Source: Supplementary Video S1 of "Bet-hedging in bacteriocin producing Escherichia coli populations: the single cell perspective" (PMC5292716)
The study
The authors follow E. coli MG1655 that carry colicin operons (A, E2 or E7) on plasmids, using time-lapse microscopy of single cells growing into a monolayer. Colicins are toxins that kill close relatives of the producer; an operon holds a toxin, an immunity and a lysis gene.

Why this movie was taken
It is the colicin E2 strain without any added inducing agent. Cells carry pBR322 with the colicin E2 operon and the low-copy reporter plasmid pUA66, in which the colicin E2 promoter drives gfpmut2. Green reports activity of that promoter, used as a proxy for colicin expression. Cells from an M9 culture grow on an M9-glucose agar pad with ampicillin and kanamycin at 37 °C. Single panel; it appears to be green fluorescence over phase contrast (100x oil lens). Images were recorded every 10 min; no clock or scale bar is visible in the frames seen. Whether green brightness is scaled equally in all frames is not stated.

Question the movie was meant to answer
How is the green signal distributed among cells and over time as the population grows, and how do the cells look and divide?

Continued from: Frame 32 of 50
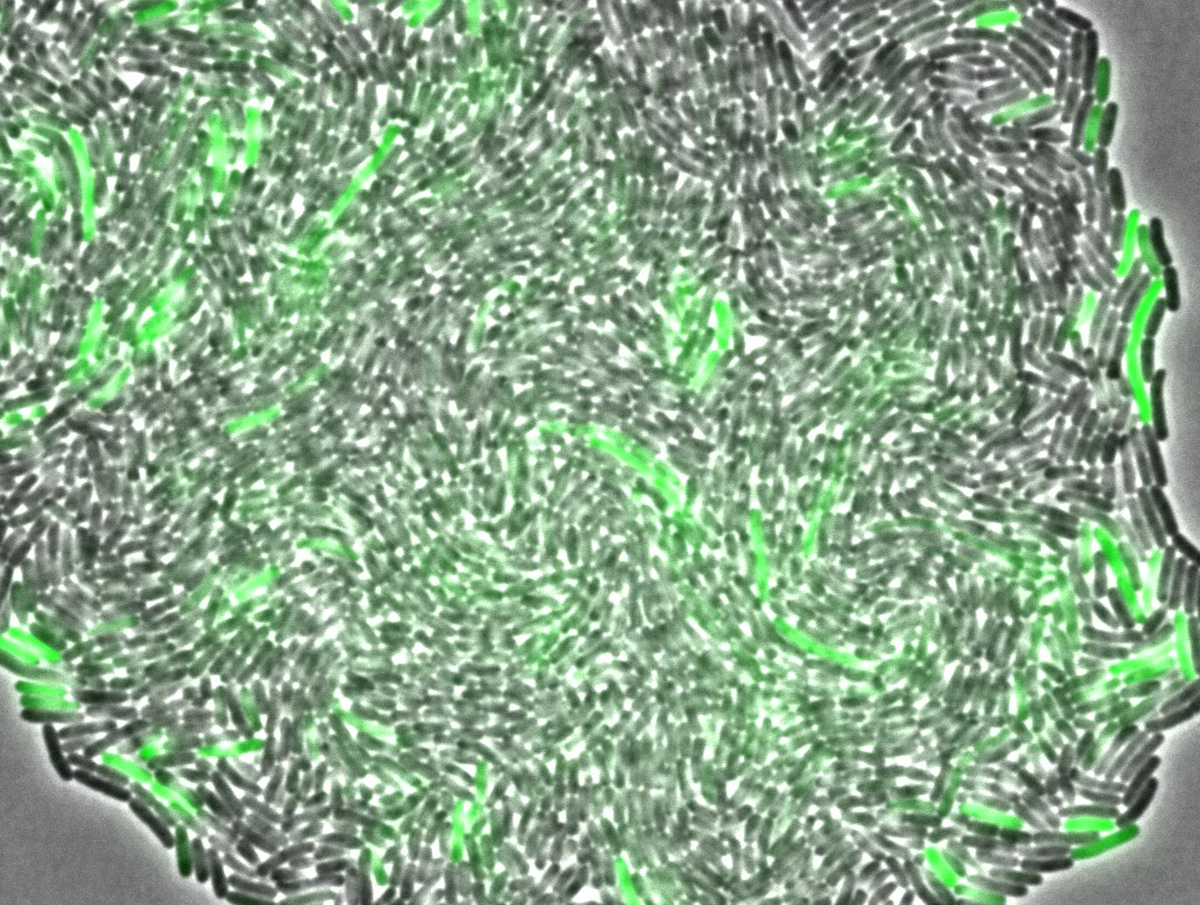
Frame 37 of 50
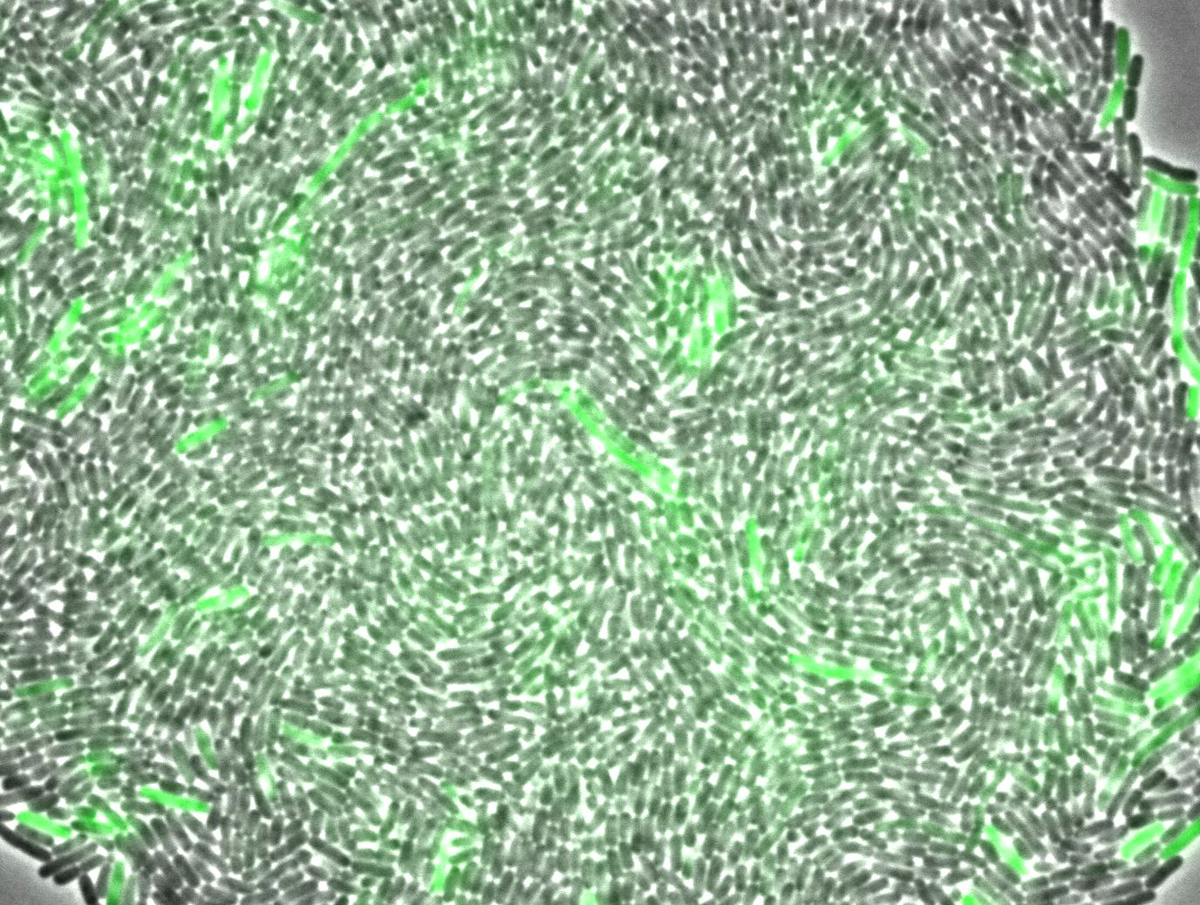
The colony's growth keeps slowing, probably because crowded cells deplete glucose or oxygen and accumulate waste. Bright interior cells serve as landmarks: they drifted only about a tenth farther apart in 50 minutes, a span that once gave two doublings. Rods elsewhere look shorter and more sharply packed, as expected if division outlasts elongation on entry to stationary phase, although growth into a second layer could hide added mass.

The colicin-reporter pattern is nearly frozen, with few new activations. The isolated interior rod stays bright and undivided, but since its neighbours have slowed too, SOS arrest cannot be credited specifically. Little dilution lets stable GFP persist after promoter activity has ceased. The rim filament, where cells still grow, passes about 190 pixels' length, several times its neighbours. A short bright cell separates from its end while the long remainder stays unbroken, so division is not wholly abolished; cutting off a small polar cell is one way a filament can return to normal length.

The compact cell near the lower rim fades gradually into a diffuse patch; overlap or tilting fits better than abrupt lysis, which remains undemonstrated.

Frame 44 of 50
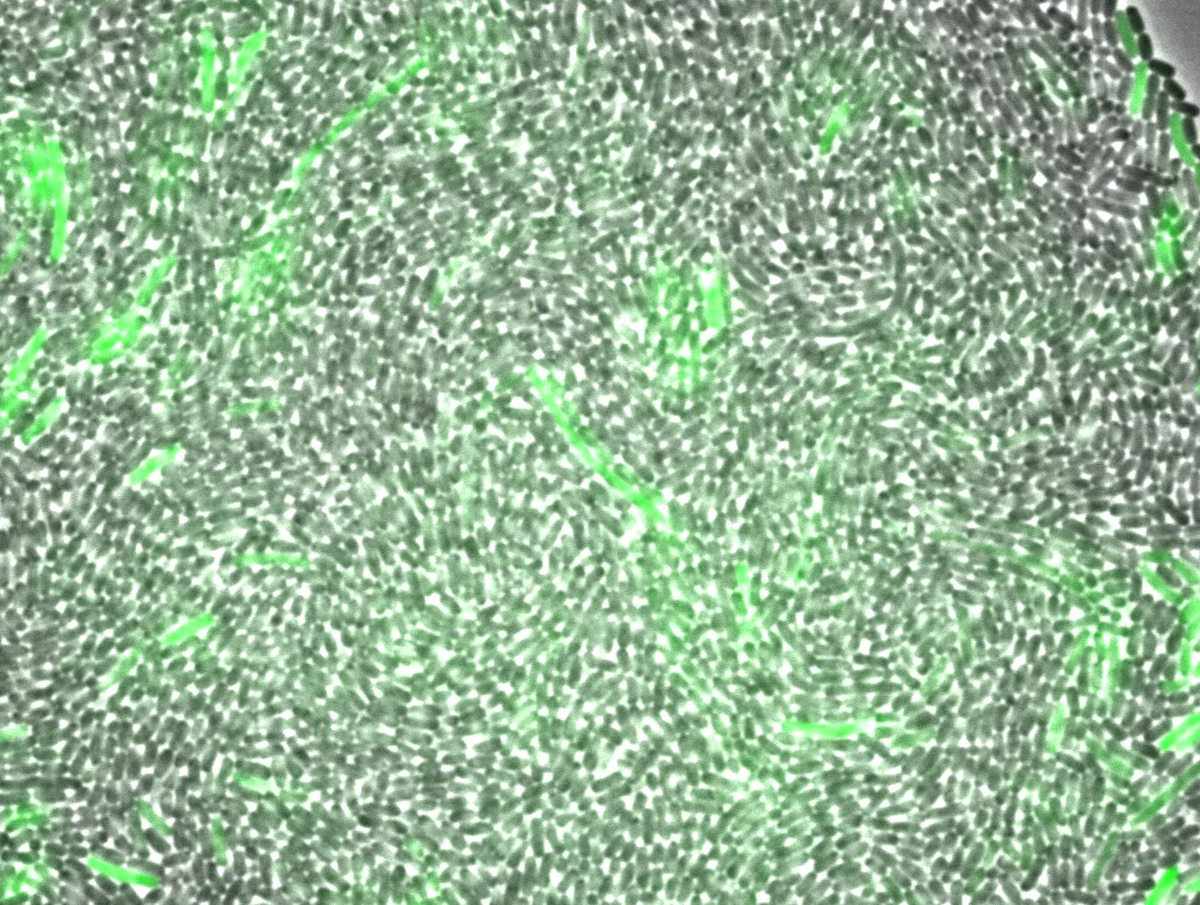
The colony has almost stopped spreading, yet its dim cells keep dividing into shorter rods, which strengthens the case for entry into stationary phase. Bright interior cells drift only about 7% apart in 70 minutes, mostly in the first 40, while the rods around them become stubby. As they shorten, the swirling files lose alignment, probably because short rods align less well; tilting or a second layer may add to the disorder.

Several strong reporter cells do not follow this shift. The isolated interior rod and one near the lower edge stay about as long as before, roughly twice the length of dim neighbours or more, with no clear septum. Since nearby dim cells still divide, a division block specific to expressing cells, such as SulA, becomes plausible for them too, as for the rim filament.

No new strong activation is evident. Most bright cells keep their signal, as stable GFP would without dilution, so this need not mean ongoing promoter activity. The rim filament has left view, so its fate is unknown. Some bright groups blur, but no lysis is clear.

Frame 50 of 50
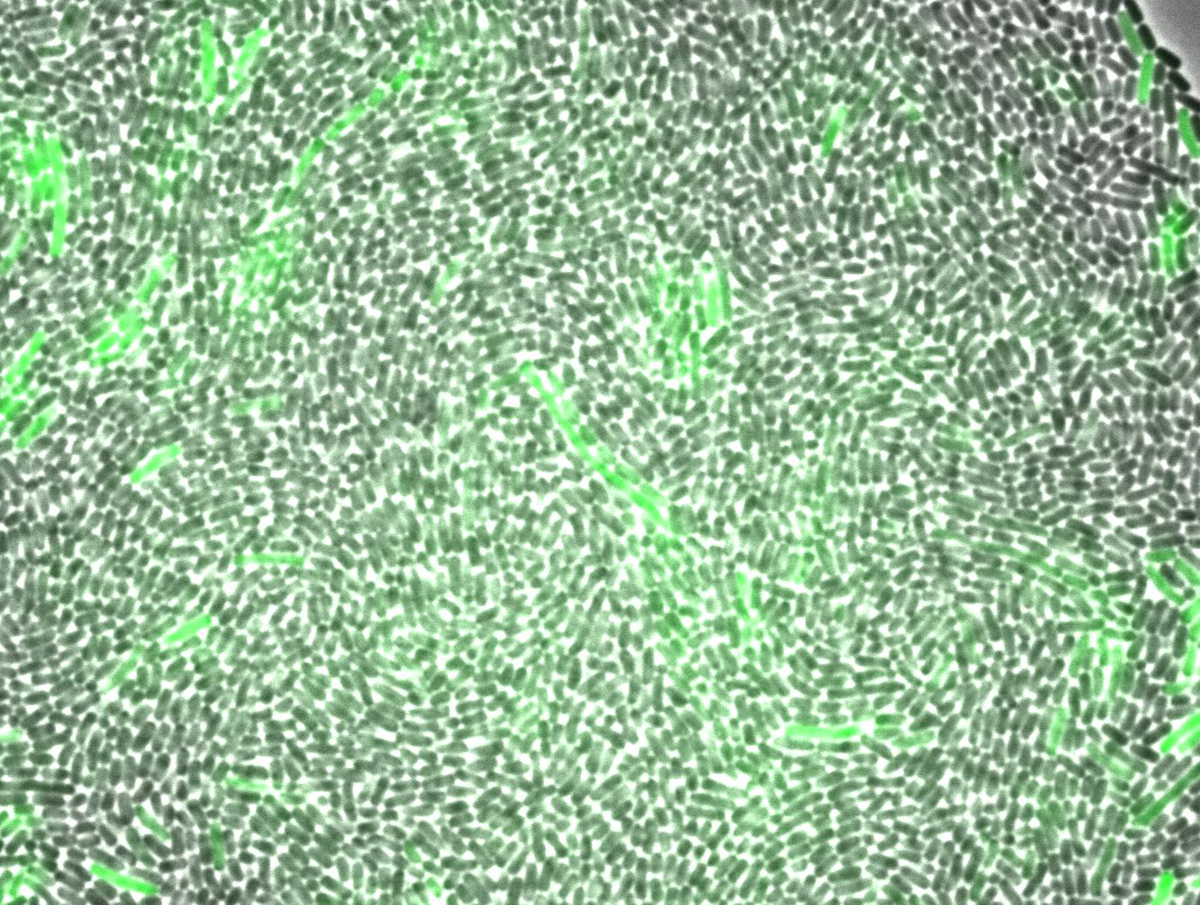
The colony has stopped growing: over the last hour interior reporter cells hold their positions to within a fraction of a percent, and the rim's last slow creep ends about 40 minutes before the movie does, consistent with stationary phase. Rods appear more sharply outlined and evenly packed, through settling or a small focus shift, but I see no clear new round of division.

The promoter pattern is locked in place. The same scattered rods and older family patches remain visible, with no convincing new activation, because stable GFP is no longer diluted. It now records past activity more than present expression. The isolated interior rod and several others stay long and undivided, but with neighbours also stalled, this interval cannot test the SulA idea further.

Across the movie, uninduced cells mostly kept colicin E2 promoter activity low, while a minority fired at different times, leaving family patches wherever they kept dividing. Highly expressing cells mostly remain visible as intact rods, so neither lysis nor toxin release is demonstrated; activation does not mean immediate death.

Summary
These E. coli carry a DNase colicin operon that, from other work, LexA represses until RecA responds to DNA damage. With no inducer, activation must come from leakage or chance events. Four short rods (0 min) doubled about every 25 minutes, reaching 100-130 cells by 130 min. Growth pushed the raft into bends and folds, and rods overlapped from about 160 min, probably starting a second layer. Early reporter signal followed one lineage, which divided normally and whose contrast softened as dilution of stable GFP would predict. From about 160 min, and most clearly at 250-310 min, scattered rods brightened separately against dim neighbours, which favours fresh promoter firing, probably spontaneous SOS activation. Some bright cells kept dividing, one rim cell grew into a filament, and others barely elongated. Visible expansion fell from about 30% per ten minutes to about 10% by 200 min, partly through layering, and landmarks drifted only a tenth apart between 310 and 360 min. Dim cells were stubby by 430 min, and spreading ended near 450 min, consistent with stationary phase. Without dilution, GFP then recorded past promoter activity more than current expression. I saw no clear lysis, and toxin release is invisible here.

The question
The movie answers this partly. Reporter distribution is clearly heterogeneous: weak-to-moderate signal in related files at frame 14, scattered bright rods and family patches among mostly dim cells at frame 26, more than twice as many such patches by frames 29-30, and nearly the same pattern from frame 37 to 50. Most cells divide as regular rods, then become stubby as expansion slows. Several bright rods stay longer and undivided, though bright cells visibly divided earlier. The movie cannot give absolute expression over time: the dim majority's brightness rises and falls with the empty pad's tint, so scaling or background cannot be separated from expression. Overlapping cells and loss of the colony's edges from view also prevent a reliable fraction of expressing cells.

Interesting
Some bright cells grow without dividing: a rim cell lengthened about 1.6-fold in 30 minutes and later released only a short cell from its end (frames 29-35), and interior rods stay long while dim neighbours shorten (frames 37-50). SulA may block their division, or colicin expression may burden them. In the study's reporter-only control, a bright cell also became long among dividing neighbours, so the colicin operon is probably not required. I am confident of the contrast, less of the cause. Deleting sulA, marking FtsZ and comparing tracked cell lengths would test this.

Adjacent rods often brighten together (frames 28-32). Sisters may inherit DNA damage or an SOS state, although shared local stress is possible. Confidence is moderate for the pairing, low for kinship. Lineage tracking, with a second SOS reporter and comparison against unrelated neighbours, would separate these.

Activations accumulate while expansion is already slowing, then level off (about 25 strong patches at frame 26, about 65 at frames 29-30). Nutrient limitation could raise promoter activity, or a larger population may simply yield more chance events. In other work without inducer, few cells expressed colicin E2 in exponential growth and more did on entry to stationary phase (PMC4353708). Confidence is low. Counting activations per cell-hour while a microfluidic chamber holds glucose constant or lowers it would test this; a noncleavable LexA would test SOS dependence, and a constitutive fluorescent control would correct for dilution and display effects.

